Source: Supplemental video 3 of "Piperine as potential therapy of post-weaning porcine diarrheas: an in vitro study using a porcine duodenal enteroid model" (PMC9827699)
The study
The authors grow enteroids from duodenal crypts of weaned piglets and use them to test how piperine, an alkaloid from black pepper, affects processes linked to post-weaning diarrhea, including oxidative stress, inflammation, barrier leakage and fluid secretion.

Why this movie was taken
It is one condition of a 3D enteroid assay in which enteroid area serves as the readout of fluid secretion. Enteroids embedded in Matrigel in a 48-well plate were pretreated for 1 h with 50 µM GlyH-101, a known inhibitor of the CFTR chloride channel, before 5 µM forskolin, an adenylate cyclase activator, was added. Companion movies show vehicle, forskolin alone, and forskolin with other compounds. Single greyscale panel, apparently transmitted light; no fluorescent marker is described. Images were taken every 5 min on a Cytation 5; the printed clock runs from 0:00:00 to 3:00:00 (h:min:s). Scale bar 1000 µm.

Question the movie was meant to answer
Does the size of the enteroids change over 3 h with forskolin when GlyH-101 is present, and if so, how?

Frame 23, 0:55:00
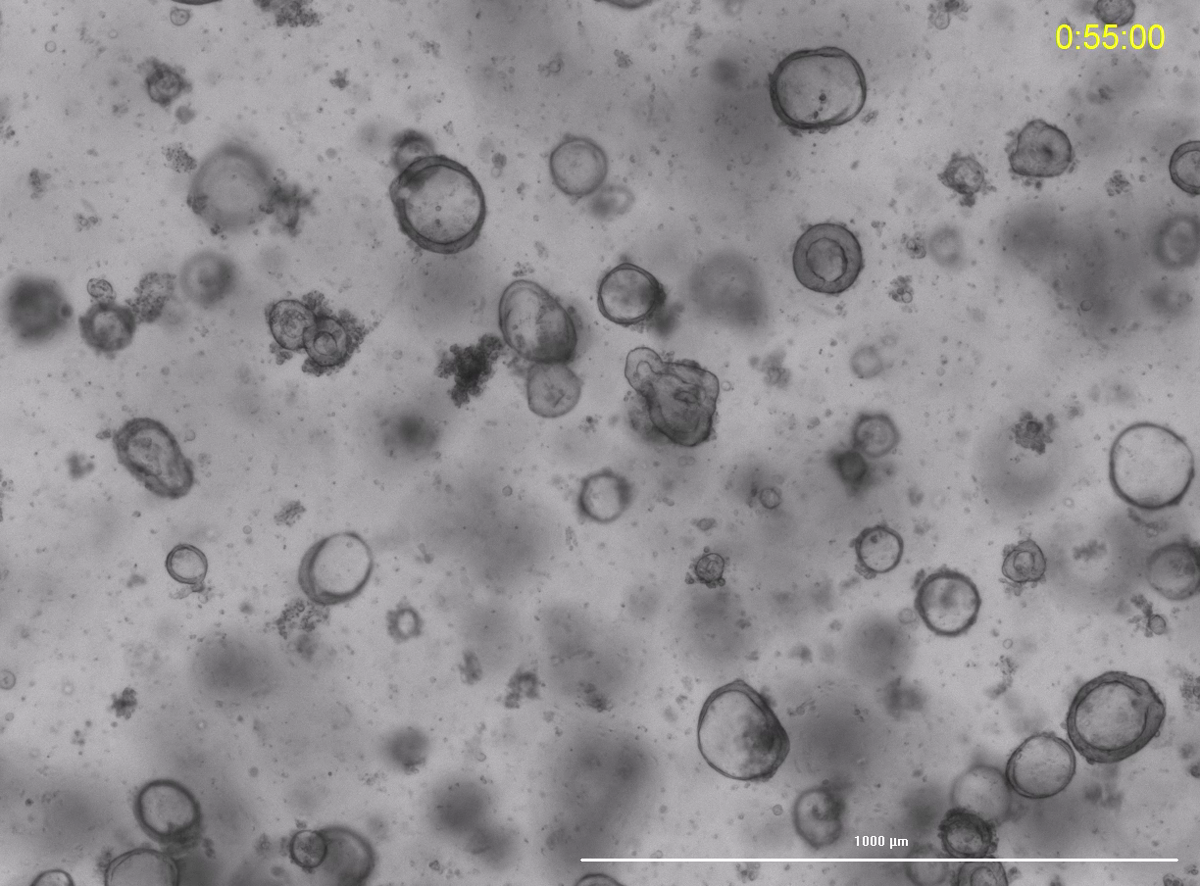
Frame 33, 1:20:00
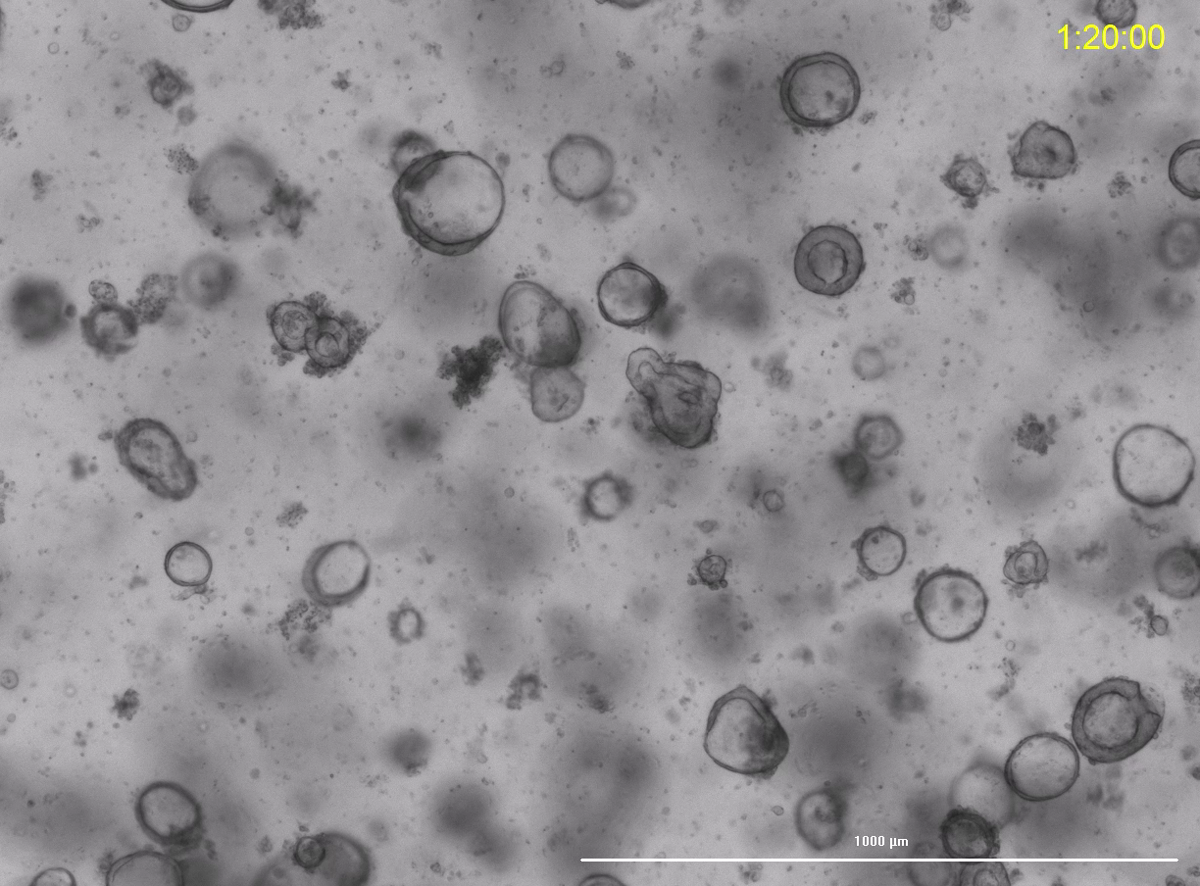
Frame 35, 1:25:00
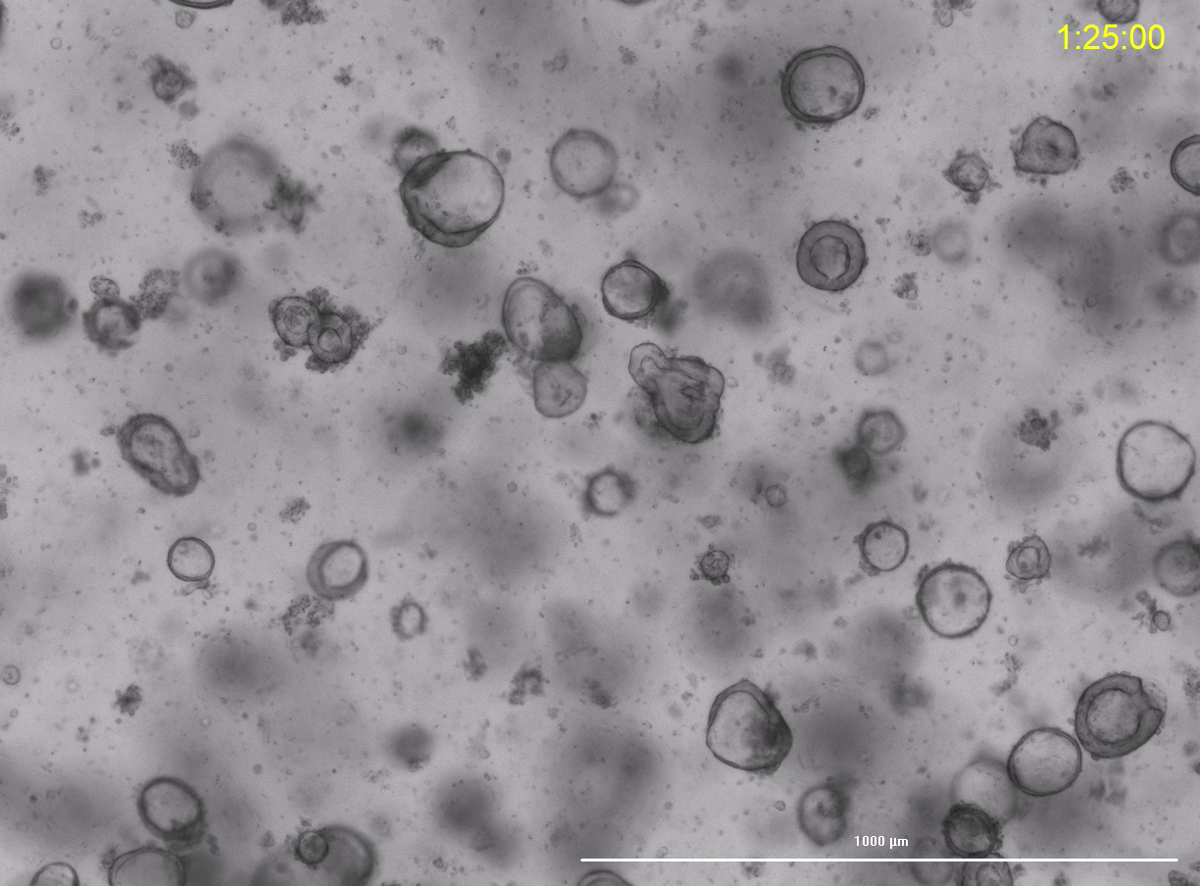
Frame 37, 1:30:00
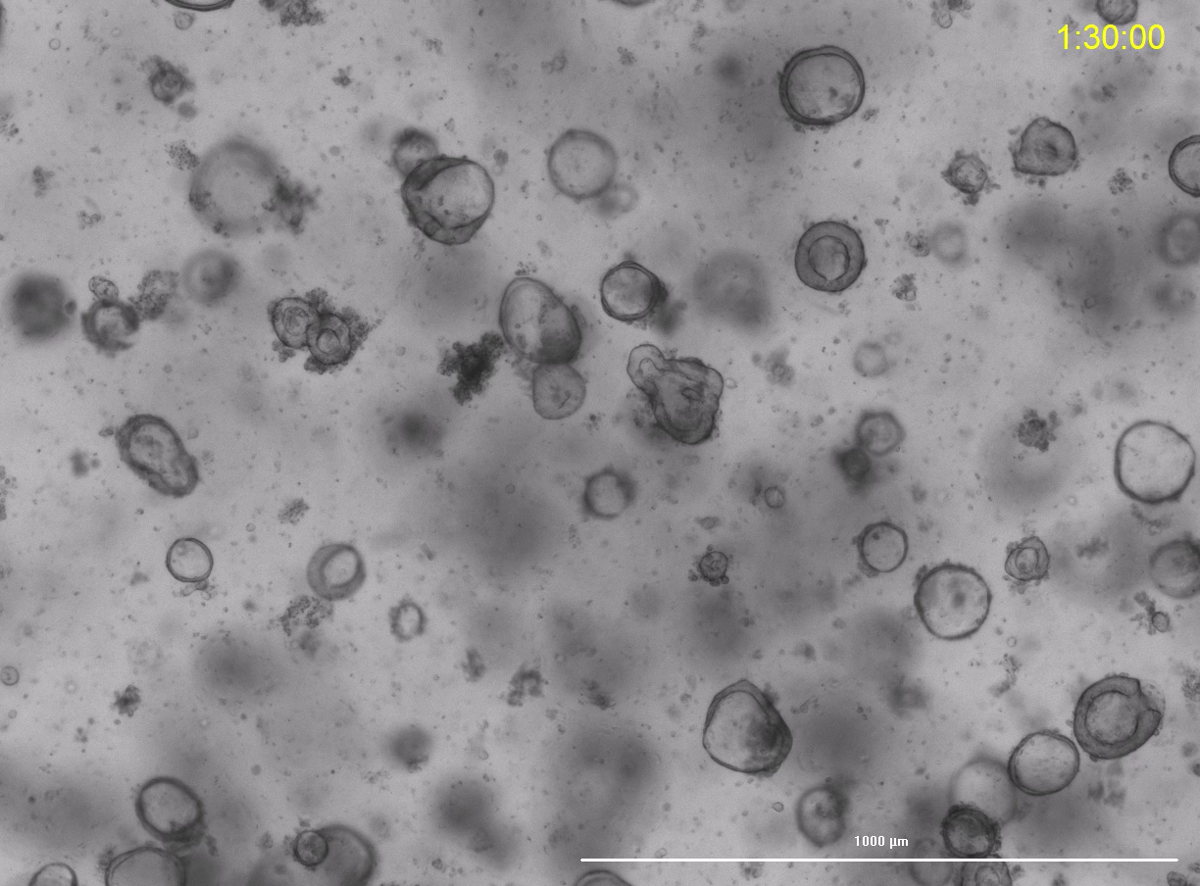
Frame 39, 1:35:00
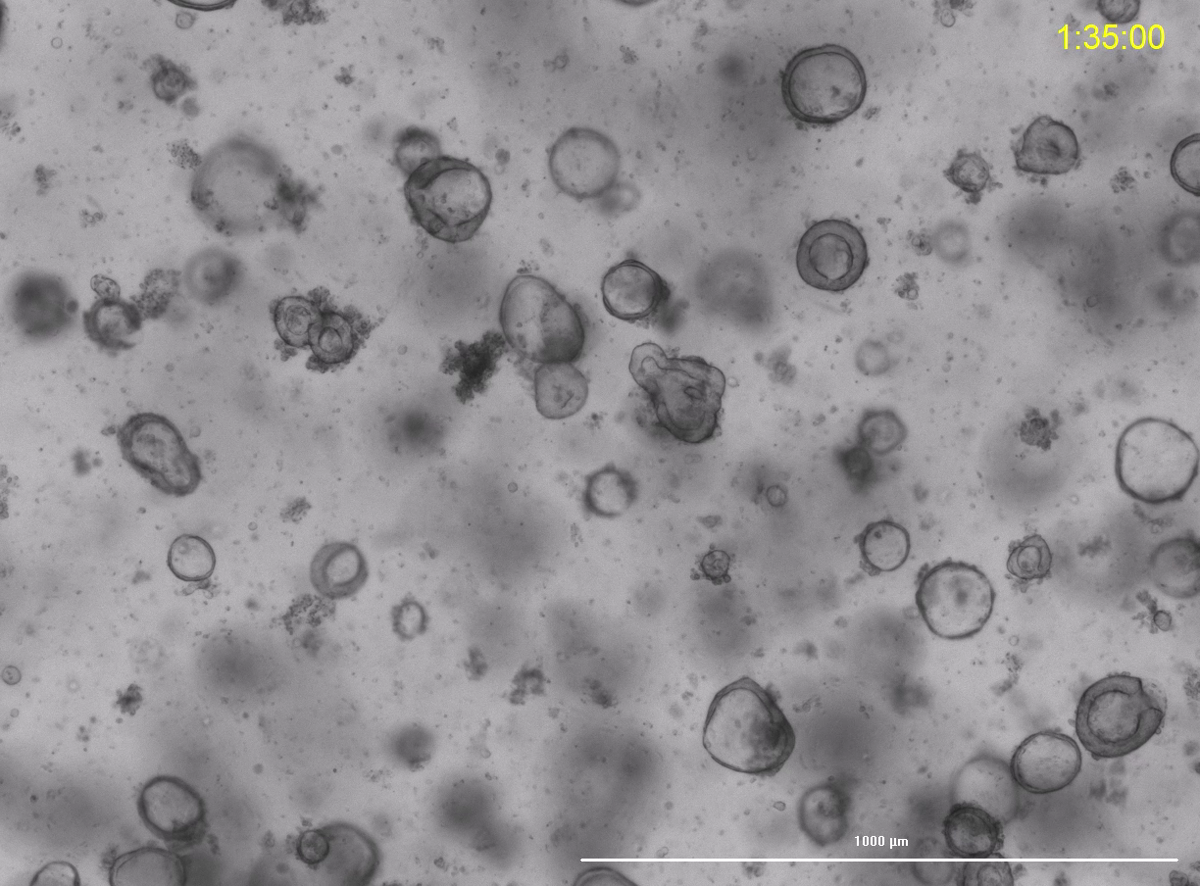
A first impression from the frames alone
Refilling after a breach can be nearly as fast as first filling, which makes poor drug access to the sealed lumen a weaker explanation. Seen: after losing fluid, the small cyst beside the large oval enteroid refills with its rim moving out about 2.5 µm per 5 min, and the oval enteroid left of the lobed one refills at about 3 µm per 5 min, against about 3 µm early in another cyst. Established: GlyH-101 blocks CFTR from its outer, here luminal, face. Inference: a breach may let bath drug enter the lumen, so each rupture is a natural test. If drug had been excluded before, refill should slow afterward. It does not clearly do so here. Outward flow may keep the bath out, however, and the lower-left cyst refilled poorly.

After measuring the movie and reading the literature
Leaky gut organoids refill slower, drug or not
Pig gut organoids that suddenly lose fluid do refill, but in 9 of 9 followed here at less than their own first peak filling speed (about 60%), and because organoids without the blocker GlyH-101 show about the same ratio, the refills do not reveal whether the drug reached the lumen.

A sealed enteroid secretes into its lumen and swells. With forskolin and GlyH-101, enteroids here swell, abruptly lose fluid, thicken their wall and swell again. The first reader proposed that each rupture admits bath drug, so undiminished refilling argues against poor drug access. Entry itself cannot be tested here: there is no bath tracer and no luminal dosing.

The losses and refills are real. I traced outlines through 37 time points; noise is about 0.12 µm per step, while releases are about 4-19 µm. Quoted refill speeds hold: 2.4 and 3.2 µm/5 min beside the large oval, 2.5 in the oval left of the lobed one. The comparison fails: it used another cyst. Own first fillings peaked at 4.7 and 5.1. All 15 refills, in 9 of 9 enteroids, were below the own first peak; the median ratio was 0.60, and 0.68 matched for radius (7 of 7 below one). The peak ratio is biased low because a peak is a selected maximum, and a few radius-matched refills came within 11% of first filling.

Does slowing mean the drug got in? The paired controls do not say so. The ratio is 0.61 with forskolin alone (8 enteroids) and 0.63 with CFTRinh-172 (7), p=0.37 and 0.68. Refill was faster than just before release in 5 of 7. Against this, absolute refill with GlyH-101 is only 1.54 µm/5 min, versus 3.16 and 2.47, a larger gap than in first peaks (3.59, 4.18, 3.79). These are single, different wells and the gap was not tested. In the loosest setting the difference from forskolin alone reached p=0.08. A modest drug effect is therefore not excluded. The simplest reading is an early secretory peak that fades, plus leak; those causes are inferred.

Better evidence on access is in the paper: GlyH-101, same dose and pre-incubation, blocks STa swelling in the same closed geometry (Fig. 7; text; movie), although STa is a weaker stimulus. The authors credit extra forskolin mechanisms. Fig. 6 plots only 3 h areas, which catch each enteroid at an arbitrary phase of its cycle; I found no refill data in the passages read.

Collapse after forskolin is known: a human organoid study limited its readout to 30 min for this reason (PMC5101536). What is left as new is the paired refill ratio, in three wells. This is a corrective: an ordinary leak/refill cycle, misread through an unpaired comparison, giving no verdict on drug access.

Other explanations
1. First reader: refill is unslowed, so poor luminal access is a weak explanation. FOR: refill is not slower than just before release (5 of 7). AGAINST: 15 of 15 refills are below own first peak; the quoted comparison used a different cyst; bath entry is not shown. About 3%.

2. Drug enters at the breach and adds slowing. FOR: 9/9 slowed; low absolute refill (1.54 vs 3.16); nominally lower radius-matched ratio (0.68 vs 0.84). AGAINST: similar peak ratio without GlyH-101; radius-matched difference unstable (p=0.10-0.95); no step down against the pre-release rate. About 12%.

3. Tracking, focus or drift artefact. AGAINST: losses visible by eye with a thickening wall, non-synchronous, far above 0.12 µm noise. FOR: contours of C take in debris and of E a neighbour, so these two are less exact. About 5%.

Separate question, why GlyH-101 fails against forskolin (not tested by refills): the authors favour additional forskolin routes. They report that GlyH-101 blocks STa swelling at the same dose and pre-incubation (Fig. 7), and little swelling is seen in that movie, so the drug can act in closed enteroids. Against: STa is the weaker drive, so partial block could look complete; the STa-alone movie itself swells only modestly by eye; dilution in a fast-filling lumen stays possible. About 50% for additional routes.

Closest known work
Nearest: PMC5101536 (opened, targeted passages): human intestinal organoids under forskolin; after 30 min some plateau and some fall, described as collapse, so readout was limited to 30 min. Same: collapse after forskolin swelling. It also gave GlyH-101 at 50 µM 1 h before PGE2; I read the legend, not the outcome. Left as new: pig duodenum, and per-enteroid refill compared with own first fill, with and without CFTR inhibitors.
PMC9849171 (opened, targeted passages): GlyH-101 and CFTRinh-172 also hit Orai1, ENaC and other channels; no organoid refilling.
PMC10937908 (opened for collapse/leak/rupture/burst): organoid segmentation for swelling; only dye leakage matched.
PMC8699884 (abstract only): fluorescence CFTR assay in iPSC intestinal organoids. PMC9079111 (abstract only): propidium iodide entry as a permeability test, a kind of tracer that could test bath entry.
No paper found comparing first filling and refill under an inhibitor, within openly licensed titles and abstracts.

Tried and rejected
Five event/window settings: peak ratio 0.50-0.61 in the main movie, never significantly different from the two controls (lowest p=0.08). Radius matching, volume rate and pre-release rate, to remove geometry and time: radius-matched p=0.10-0.95 against forskolin alone. Forskolin alone is not uniform: 24 of 25 refills fell below own first peak, with c at 4.65 vs 4.15 above it and h 3.99 vs 4.21 near it. Left out for failed or overlapping outlines: forskolin alone f, i, k; + CFTRinh-172 c, f, k. Main I, P and Q had no usable release and served as non-release comparisons. Rejected: splicing (only display duplicates); stage drift up to about 27 µm, which moves whole frames and not single radii.

